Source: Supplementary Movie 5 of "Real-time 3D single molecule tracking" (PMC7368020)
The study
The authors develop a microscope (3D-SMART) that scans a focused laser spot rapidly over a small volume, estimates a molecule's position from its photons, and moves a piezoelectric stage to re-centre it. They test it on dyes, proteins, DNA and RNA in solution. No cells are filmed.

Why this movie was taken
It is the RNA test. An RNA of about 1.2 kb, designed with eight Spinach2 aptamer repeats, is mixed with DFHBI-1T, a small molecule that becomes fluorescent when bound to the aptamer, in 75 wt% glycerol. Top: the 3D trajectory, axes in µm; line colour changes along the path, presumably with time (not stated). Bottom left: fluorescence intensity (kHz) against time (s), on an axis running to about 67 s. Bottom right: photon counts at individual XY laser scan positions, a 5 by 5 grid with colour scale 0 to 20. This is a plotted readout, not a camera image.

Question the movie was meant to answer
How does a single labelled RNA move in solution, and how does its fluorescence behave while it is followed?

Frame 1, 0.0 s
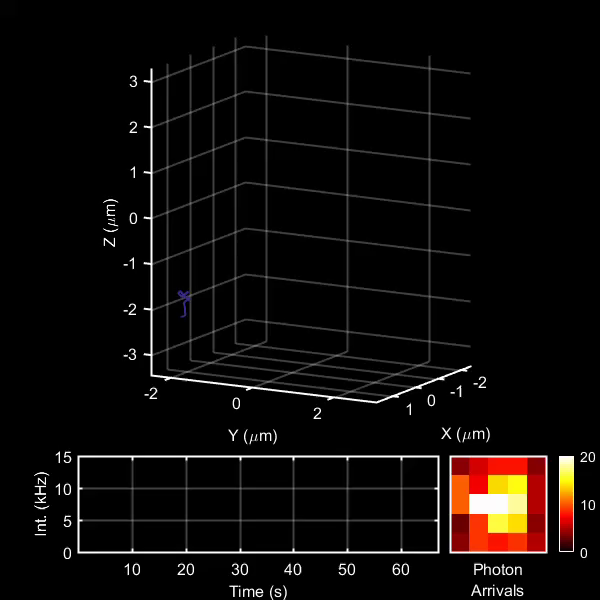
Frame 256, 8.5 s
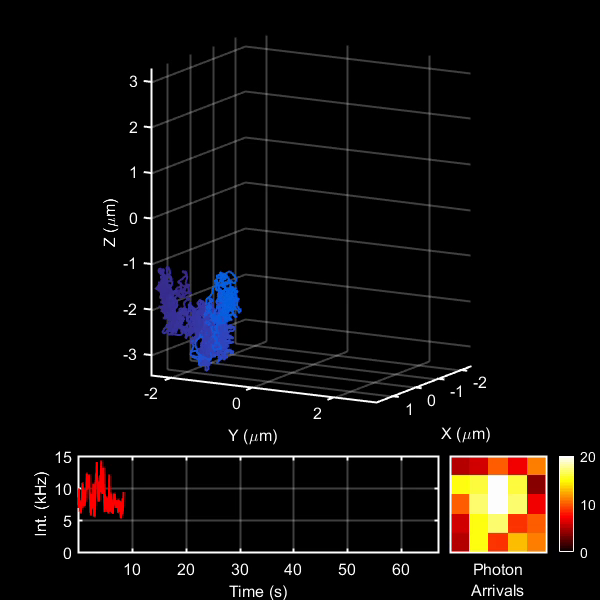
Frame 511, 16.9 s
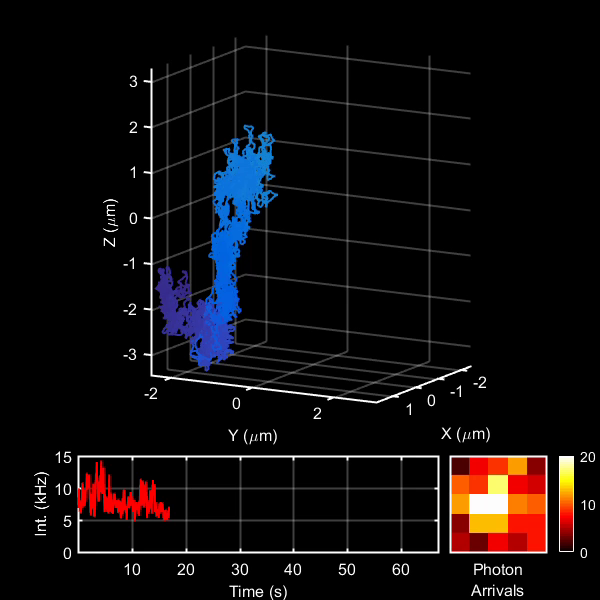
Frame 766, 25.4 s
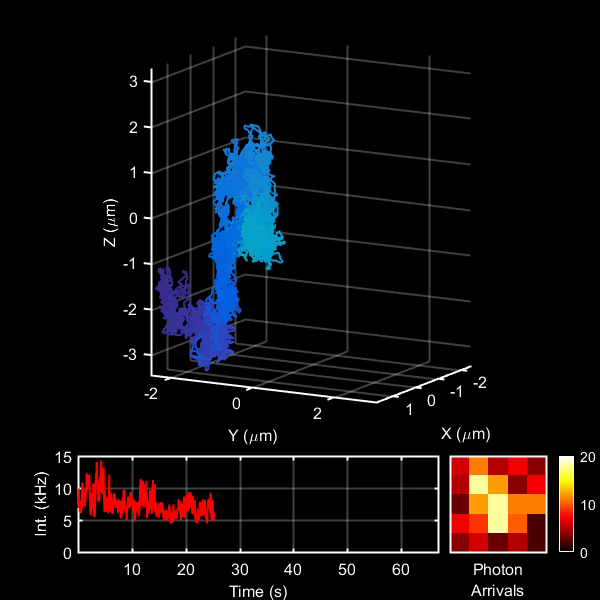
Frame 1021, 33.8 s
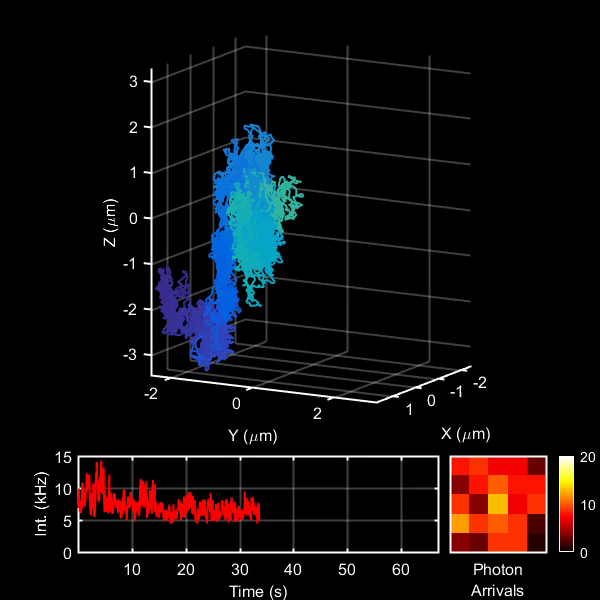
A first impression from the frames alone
The tracked object moves about ten times more slowly than one free 1.2 kb RNA should. Seen: over 67 s the path covers only a few micrometres. My readings from the plot gave sideways steps of about 0.06-0.12 µm²/s. Established: diffusion coefficient scales as kT/(6πηr). Assuming about 30 mPa·s for 75 wt% glycerol, this gives an apparent radius of roughly 60-120 nm, whereas a compact RNA near 10 nm should give about 0.7 µm²/s. Inference: the object may be several RNAs held together, perhaps by G-quadruplex or inter-repeat pairing. It could also be a very open fold in glycerol, or tracking may select slow, bright objects. The background does not predict such slow motion.

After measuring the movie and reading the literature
Tracked RNA diffuses too slowly for one RNA
The glowing RNA in this movie drifts roughly five to seven times more slowly than one folded RNA of its length should, and 40 of the 41 RNA tracks plotted in the paper's supplement are also slower than expected; why (clumping, an extended shape or selection) has not been tested.

First, what could not be tested: there are no raw data, no beads in the same glycerol, no RNA dilution or refolding, and no oligomer assay. The cause of the slow motion is therefore inferred. One measurement also sits badly with simple diffusion: vertical motion is 2.65 times faster than sideways, which isotropic simulations produced in at most 3% of runs. A smaller vertical excess appears in the control movies, so the instrument may be biased.

Seen: the object is slow. Sideways diffusion is about 0.06-0.07 µm²/s at 1-5 s, vertical about 0.16-0.17 at 2-5 s, and the three-axis mean about 0.095 throughout the track. The same measurement gives 2-5 µm²/s in the dye, BSA and DNA movies. Drawn synthetic tracks return roughly their true speed.

Expected: at about 31 mPa·s, an RNA of 10-15 nm radius should give 0.47-0.70 µm²/s. The track is five- to seven-fold slow; tenfold holds only for its sideways part against a 10 nm radius. Stiff duplex DNA of this length would give about 0.20.

The paper already plots this. In Supplementary Fig. 18 the mean is 0.14 µm²/s; 40 of 41 tracks are below 0.45 and 32 of 41 below 0.20. The passages found make no comparison with expectation. They blame aggregation for the many-dye tracks only. By my reading of Fig. 3k, 32 of 41 tracks carry about seven dyes or fewer, so at least 31 of those are slow too.

Untested cause: I lean to assemblies of several RNAs, at about 40%. RNA was at about 7 nM, over a thousand times the DNA concentration, with magnesium and potassium, and Spinach repeats misfold. Counting against it, those 32 of 41 tracks are no brighter than one eight-repeat RNA could be, this one shows only about three dyes early and one late above local background (rough), its speed does not clearly change as it dims, and eight copies of a related aptamer stayed uniform in cells. A single duplex-like or extended RNA is a serious rival, at about 25%: the BSA control also reads 1.5-fold slow, which would bring 0.20 close to the population mean. This track's three-axis value excludes 0.20, its vertical value does not. Selection, viscosity and tracking bias share the rest. Durations (22 of 41 under 20 s) argue against selecting only long tracks.

The nearest known work is the source paper itself. What is left is a comparison it does not make, and a caution about reading its dye counts as occupancy of single RNAs.

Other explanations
1. One RNA in an extended or duplex-like form (double-stranded or template-bound), about 25%. For: predicts 0.20; fits low dye counts; the paper's BSA histogram averages 1.55 (n = 43) against about 2.3 for a 3.5 nm radius, and a similar 1.5-fold bias takes 0.20 to 0.13, near the 41-track mean; this track's vertical D (0.16-0.17) fits. Against: this track's three-axis mean excludes 0.20; 19 of 41 tracks are below 0.10.
2. Selection of slow objects, about 15% as main cause, and able to act with clumping. For: crowded sample; in Supplementary Fig. 25 the longest dsDNA tracks are slow. Against: the instrument holds dye and BSA at 1.5-3 µm²/s for tens of seconds (Supplementary Fig. 17), and 22 of 41 RNA tracks last under 20 s, so these are not only the long-lived ones.
3. Solvent more viscous than stated, about 10%. Needs about five-fold. Against: 99 bp DNA at 70 and 40 wt% scales correctly. Not tested for the RNA mix.
4. Tracking effects (axis bias, crowded background, hand-over between molecules), about 10%. For: the unexplained vertical/sideways mismatch. Against: a centred spot persists, and both axes are below 0.47.
5. Plot scaling or overdrawing: excluded by checks.

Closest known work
Nearest: PMC7368020 (source, passages opened): same track and the full D distribution, aggregation named for the bright tail. Left as new: only the comparison, that 40 of 41 D values fall below a folded-RNA estimate, including at least 31 of the 32 low-dye tracks.
PMC5113152 (passages opened): radii of long RNAs at 0.5-2 nM; 16S rRNA (about 1.5 kb) about 17.8 nm at low salt, most RNAs 20-25% smaller with 10 mM Mg; notes pairing between RNAs inflates size. Supplies the expected 10-15 nm; no Spinach, no glycerol.
PMC4661537 (passages opened): Spinach arrays; 8-repeat folding efficiency 43.5% of a single Spinach; inter-aptamer misfolding suggested. No diffusion.
PMC8336797 (passages opened): large Broccoli repeats aggregate in cells. Against my reading: 4 and 8 copies stayed uniform.
PMC11551768 (search abstract only): repeat RNAs assembling by intermolecular quadruplexes; different sequence.

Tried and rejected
Compressed scale: rejected, 3 of 3 control movies measured give 2-5 µm²/s. Overdrawn pixels: rejected (first attempt failed on import). Clump breaking up as it dims: three-axis D is flat, 0.096 to 0.106 at 2 s, though sideways D doubles; not supported. Isotropic Brownian motion: does not fit the axis ratio; I earlier put this partly down to jitter, but jitter alone does not account for it. Photon-grid pedestal as proof of crowding: not decisive, corner share 60-69% against Atto 52-55%, BSA 45-57% and picomolar DNA 65-72%. 'Ten times slower': holds only for sideways motion against a 10 nm radius (0.06 against 0.70); three-axis about 5-7 times, the 41-track mean 3-5 times.

